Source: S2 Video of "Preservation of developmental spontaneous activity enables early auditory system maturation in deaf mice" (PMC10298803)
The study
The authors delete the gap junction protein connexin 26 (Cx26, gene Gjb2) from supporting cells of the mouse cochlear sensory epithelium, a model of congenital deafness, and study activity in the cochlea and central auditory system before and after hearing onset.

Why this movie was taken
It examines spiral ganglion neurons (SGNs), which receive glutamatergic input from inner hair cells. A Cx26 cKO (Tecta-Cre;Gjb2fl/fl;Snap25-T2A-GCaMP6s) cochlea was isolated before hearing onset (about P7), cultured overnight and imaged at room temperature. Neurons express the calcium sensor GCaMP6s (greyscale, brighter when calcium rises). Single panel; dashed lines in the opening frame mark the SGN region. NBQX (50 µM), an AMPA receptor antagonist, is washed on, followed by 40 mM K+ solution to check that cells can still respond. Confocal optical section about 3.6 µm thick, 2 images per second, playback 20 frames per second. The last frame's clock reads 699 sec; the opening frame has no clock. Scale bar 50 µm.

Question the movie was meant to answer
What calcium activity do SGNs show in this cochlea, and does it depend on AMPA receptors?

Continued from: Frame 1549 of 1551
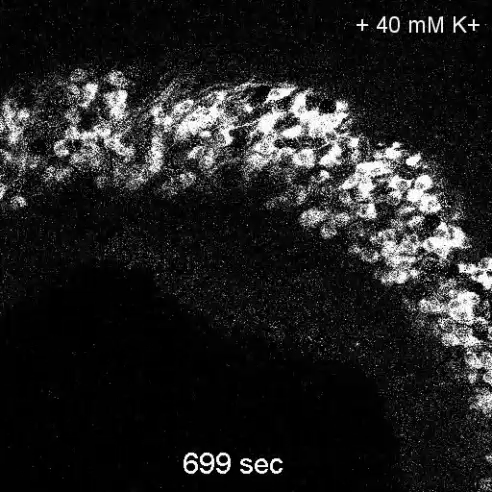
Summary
In the prehearing cochlea, from other work, supporting cells release ATP, which triggers K+ release that depolarizes nearby inner hair cells; their glutamate then makes neighbouring SGNs fire together (PMC13237392). Here supporting cells lack Cx26, yet SGNs fired in local groups throughout the drug-free recording. GCaMP6s showed a burst somewhere in the ganglion about every 10 to 20 s, moving from stretch to stretch, from the first seconds until about 352 s. The largest began at 126 s and recruited neighbours progressively to 133 s. Groups generally recovered within about 10 to 15 s, as calcium was cleared, and the longest pause was about 22 s, from 211 to 234 s. NBQX was marked from 375 s, and no group burst was seen from then until high K+ at 640 s. K+ then depolarized the neurons directly: a few somata led, most of the ganglion followed by 655 to 658 s, and calcium stayed raised to 699 s. The neurons were therefore quiet but still responsive.

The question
SGNs in this Cx26-deficient cochlea show frequent, spontaneous, reversible calcium bursts shared by neighbours (frames 153 to 861). The bursts very probably depend on AMPA receptors: none was seen for about 265 s in or after NBQX (frames 901 to 1429), more than ten times the longest drug-free pause, and high K+ showed that the cells could still respond (frames 1449 to 1549). The movie answers the first part clearly and the second strongly but not completely. The last burst ended about 22 s before the drug label, a gap no longer than an ordinary pause; recovery on washout was not shown, and this is one cochlea. Without a control SGN recording, it cannot show whether activity is normal. A companion movie (S1 Video) shows supporting cell and hair cell calcium events persisting without Cx26, which fits the proposed trigger, but the trigger was not imaged here.

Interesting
1. One burst advanced roughly 100 µm in 6 s and also extended weakly the other way. ATP or K+ may spread extracellularly, or through remaining Cx30 channels, when Cx26 is absent. I am fairly sure of the spread, unsure of its carrier. Imaging supporting cells and SGNs together, with apyrase, P2Y1 or gap junction blockers, would test it.

2. The same scattered SGNs on one arm fired together at about 57, 204 and 268 s, and an outer-edge group re-fired about 10 s after its previous peak. Fixed groups of hair cells may feed fixed groups of neurons and recover quickly. Confidence is moderate, because only a few repeats were seen. Hair cells can also fire without ATP signalling (PMC5242392), so imaging hair cells with their SGNs, and focal ATP puffs at varied intervals, would help.

3. At least two evenly filled, very bright somata of the opening view never joined a burst or responded to K+, although responding neighbours pressed against them. They are probably damaged or have saturated sensor. I am sure that they did not change, unsure why. A death marker, calcium removal or a lower-affinity sensor would separate these. Among responding cells, a few led the K+ response by about 5 s, perhaps through uneven K+ arrival or channel expression.

